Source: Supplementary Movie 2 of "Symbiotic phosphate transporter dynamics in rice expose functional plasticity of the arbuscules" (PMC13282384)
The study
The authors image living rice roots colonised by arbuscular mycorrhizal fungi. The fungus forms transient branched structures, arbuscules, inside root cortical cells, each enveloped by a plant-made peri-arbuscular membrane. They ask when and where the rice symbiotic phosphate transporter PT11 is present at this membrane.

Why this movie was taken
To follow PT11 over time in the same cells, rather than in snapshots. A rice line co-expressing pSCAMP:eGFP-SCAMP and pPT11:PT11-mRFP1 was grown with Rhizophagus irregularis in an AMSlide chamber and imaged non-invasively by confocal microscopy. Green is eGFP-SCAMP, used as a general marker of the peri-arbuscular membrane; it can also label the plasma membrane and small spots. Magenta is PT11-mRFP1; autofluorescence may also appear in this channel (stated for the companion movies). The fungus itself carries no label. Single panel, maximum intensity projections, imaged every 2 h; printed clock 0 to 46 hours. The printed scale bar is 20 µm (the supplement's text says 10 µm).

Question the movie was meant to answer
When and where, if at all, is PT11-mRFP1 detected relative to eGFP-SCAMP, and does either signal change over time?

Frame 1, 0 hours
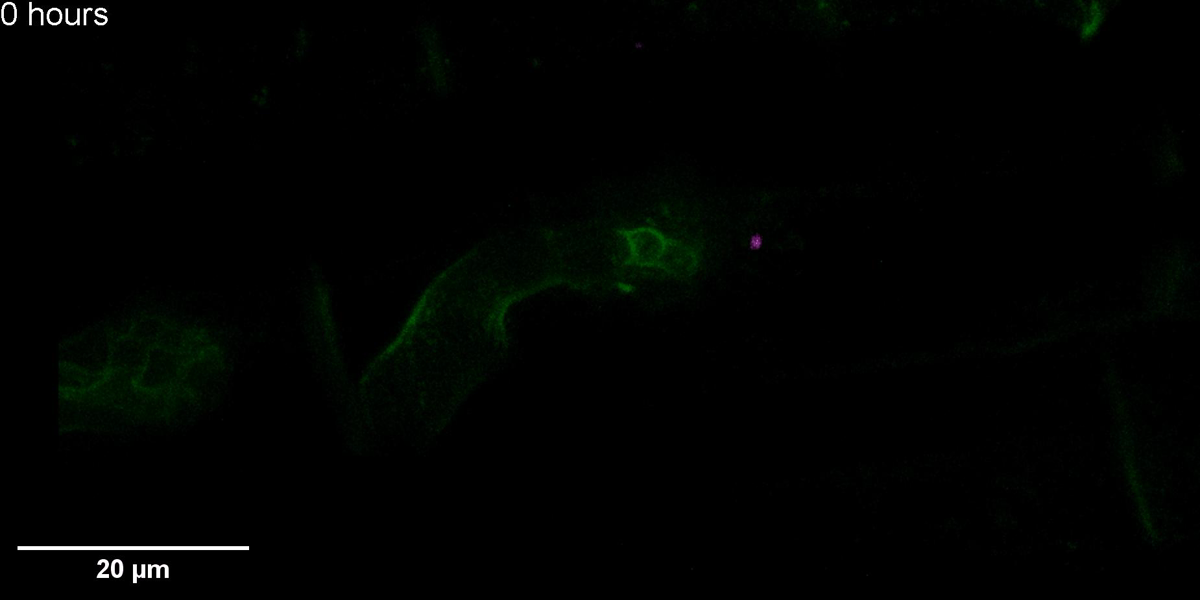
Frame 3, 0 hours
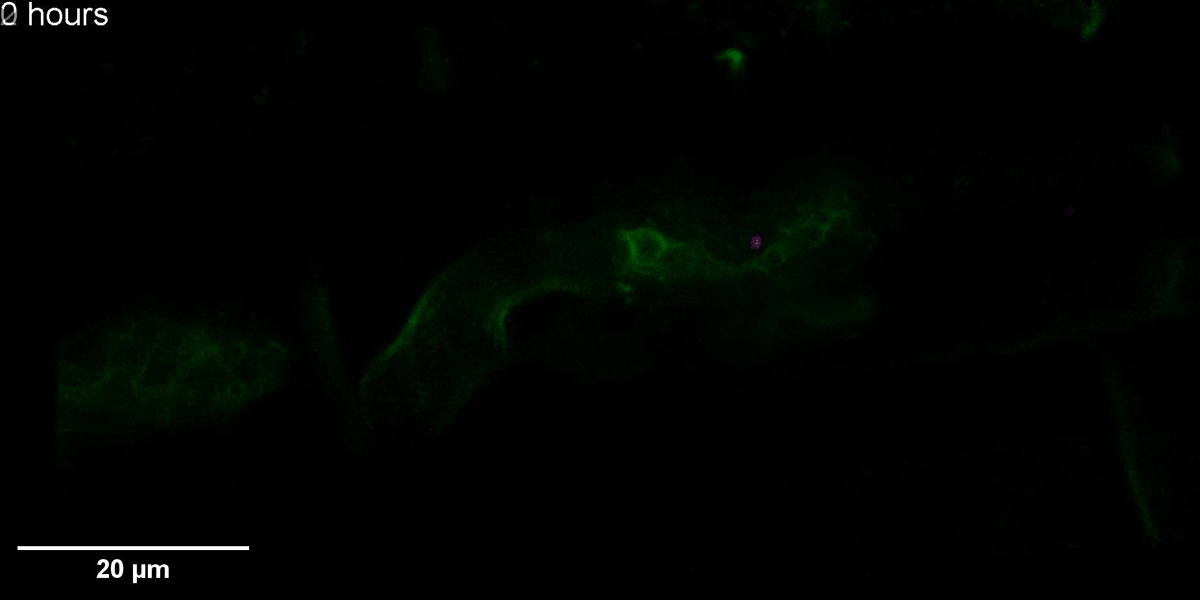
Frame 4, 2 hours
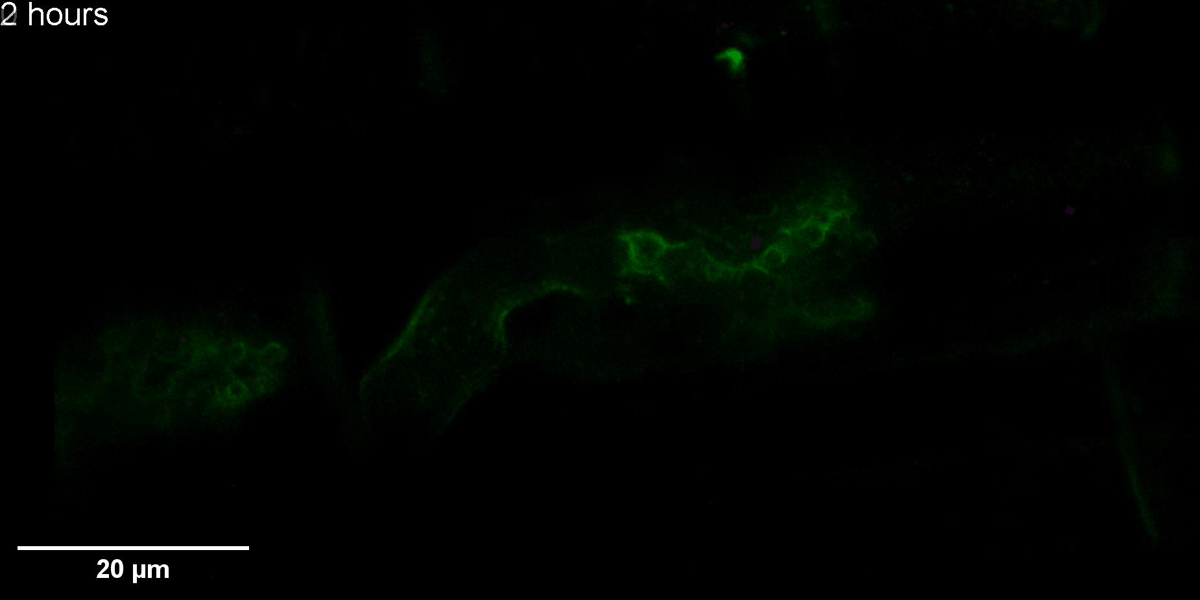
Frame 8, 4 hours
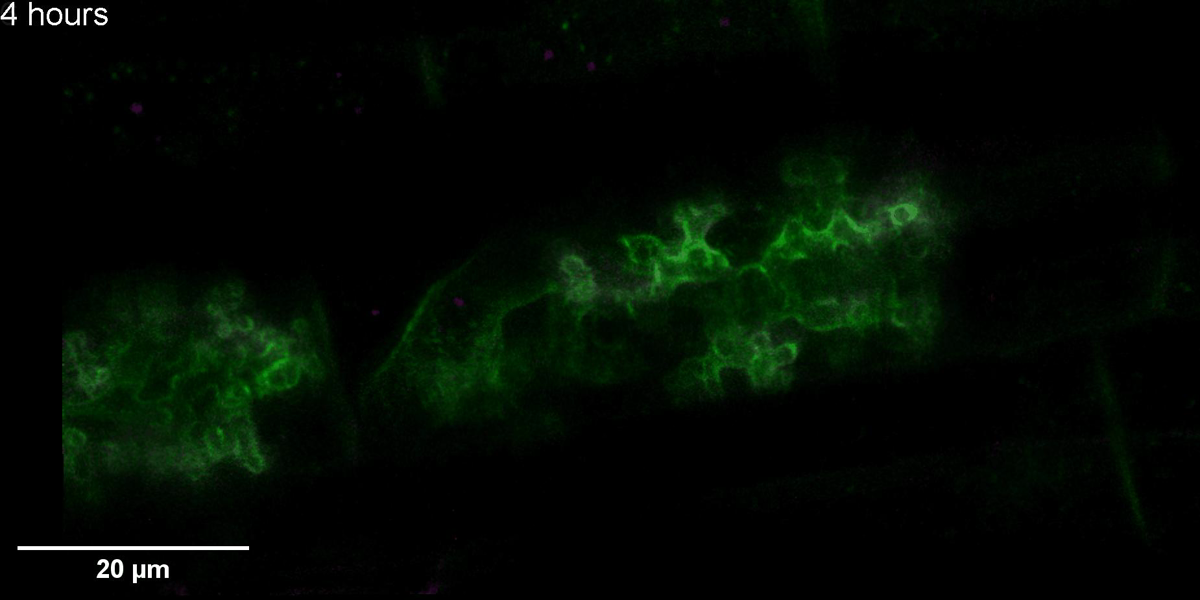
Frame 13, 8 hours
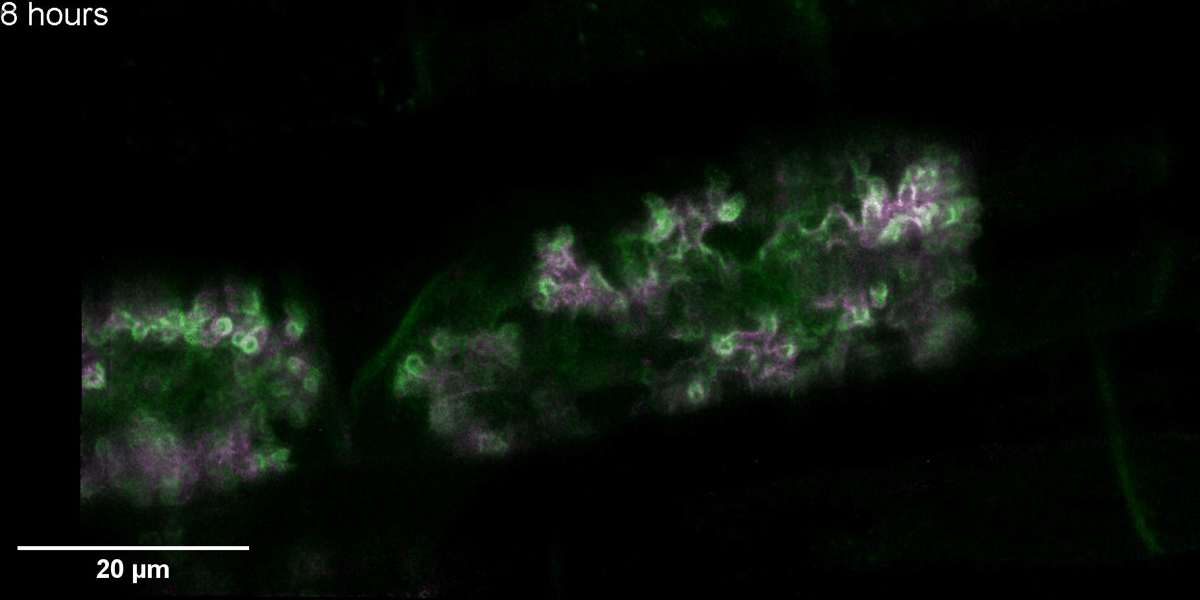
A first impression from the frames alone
SCAMP membrane precedes detectable PT11 by hours, repeated in cells of different age. Seen: SCAMP loops extend at 0-2 h with no PT11, and PT11 overlaps them from 4 h. The third arbuscule shows SCAMP loops at 14 h and faint PT11 only at 18 h. PT11 starts at the same sampled time in the two older cells. Inference: membrane building and transporter loading are separate steps, set by each arbuscule's stage rather than by imaging time.

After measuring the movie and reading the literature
Phosphate transporter appears hours after arbuscule membrane marker
In 3 of 3 rice root cells in this movie, the plant membrane around the fungus is visible for hours before the phosphate transporter PT11 can be detected on it, an order the authors already report as PT11 appearing with fine branching.

What could not be tested comes first. The movies carry no promoter reporter, so the cause of the delay is untested here. The test of whether PT11 enters old or new membrane gave mixed answers. No-arbuscule control boxes were not clean in red, so counts from Movies 3, 4 and 6 are softer than those from this movie.

Arbuscules are built in steps: a trunk enters the root cell, coarse branches form, then fine branches fill it, all wrapped in plant membrane. The reader saw the membrane marker SCAMP before the phosphate transporter PT11. The pixels confirm this in 3 of 3 cells. Using true time points only, PT11 relative to SCAMP in the two older arbuscules is 0.03-0.06 at 0-2 h, then about 0.15, 0.42, 0.73 and 0.88 at 4, 6, 8 and 10 h. The third arbuscule has clear SCAMP at 14 h but stays on that floor to 16 h and rises from 18 h. At matched green its red is 2.0 at 14 h against 34 in the older cell in the same frame, which excludes imaging settings. Its lag is about 4 h; the older cells' start was missed.

Across five movies PT11 comes at least one sample later in 20 of 22 boxes (19-21 by threshold). One box starts with PT11 and one ties, or leads by a sample at the loosest threshold. In 17 of 22 SCAMP is present from the first frame, so those lags are minima. Onsets are staggered: 10 h in a Movie 5 cell beside one positive at 0 h, and 26-28 h in a late Movie 6 cell. Many others cluster at 2-6 h, probably from filming young zones, so 'stage rather than imaging time' rests on about four late starters.

The order is seen; 'transporter loading' as a separate membrane step is not. The paper shows the PT11 promoter silent in trunk cells, both tagged versions absent there, both present in a young arbuscule, and PT11 on trunks under other promoters. Gene activation at fine branching is the best explanation; tag maturation may add a little.

The finding is in the source paper, which cites this movie for PT11 appearing 'upon fine-branching'; Figs 3 and 4 and S8 show trunks with SCAMP and no PT11. A spatial transcriptomics paper likewise places OsPT11 transcripts at the mature or fine-branching stage. Only the lag in hours is unplotted, and its cell-to-cell variation rests on three cells. Sound, but ordinary.

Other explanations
1. mRFP1 maturation or low sensitivity alone. Against: PT11-eGFP is also absent at trunks; PT11-eGFP and PT11-mRFP1 are both present in a young arbuscule with similar profiles (Fig. S6); some lags reach about 10 h, beyond mRFP1 maturation of about an hour (established knowledge). For: it could add up to one sample, and red starts as very faint haze. As sole cause: 0.05.
2. Imaging settings, depth, bleaching. Against: a PT11-negative cell beside bright PT11-positive cells in the same frames. For, locally: Movie 5 dims at 4-8 h. 0.02.
3. Onset set by time in the session. For: 4 of 4 rather synchronous cells in Movie 6 rise at about 2-4 h, most of Movie 4 at 4-6 h, and the two older cells here tie. Against: the third arbuscule (18 h), Movie 5 UR (10 h), Movie 4 vi (8-10 h), a late Movie 6 cell (26-28 h). Choosing trunk-stage zones would give the cluster (inference). 0.05.
4. A separate loading step on already built membrane. For: third arbuscule footprint above; Movie 5 UR has higher red/green on old than new footprint (0.40 vs 0.26). Against: left cell's new membrane carries about twice the red/green of old loops (0.25 vs 0.13 at 4 h); promoter swaps. Projections cannot separate old and new membrane. 0.15 as a real contributor.

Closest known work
Nearest, opened: PMC13282384 (source). Same: order, stage dependence, this very movie, plus promoter evidence. Left as new: only numbers for the lag. PMC13237562 (passages opened): OsPT11 transcripts restricted to cells with mature or fine-branching arbuscules; fixed tissue, no timing, and some fine-branched arbuscules lack OsPT11. PMC11808451 (passages opened): same chamber and eGFP-SCAMP time-lapse; no PT11 in passages read. Not opened: Kobae and Hata 2010, Kobae and Fujiwara 2014, Pumplin et al. 2012, cited by the source for fine-branch PT11, SCAMP dynamics and transcriptional timing; a search did not return Pumplin.

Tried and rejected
Against or unhelpful: (a) no-arbuscule control boxes gave red-on-green slopes with medians 0.13 (main), 0.23, 0.90, 0.34 (Movies 3, 4, 6) - autofluorescent walls and other structures, so slope alone does not prove PT11; (b) Movie 6 R rises with or just before the SCAMP threshold, Movie 5 LL starts with PT11, Movie 6 TR ties at 0.10; (c) Movie 4 cell v shows faint red haze already at 2 h, earlier than the slope score of 4 h, and Movie 4 vii has high red/green (0.25-0.31) while SCAMP is still weak; (d) old-versus-new membrane test mixed, some main-cell registrations failed and were used unshifted; (e) a possible 16 h trace in the third cell: red 3.3 at green 60-120 against 1.9-2.3 floor, but it follows green (0.71) more than later red (0.39), so not claimed. Corrected: left box first included the scale bar; third-cell box included a magenta thread, then trimmed; first Movie 6 late box was contaminated by a neighbour, then tightened; one control script failed.

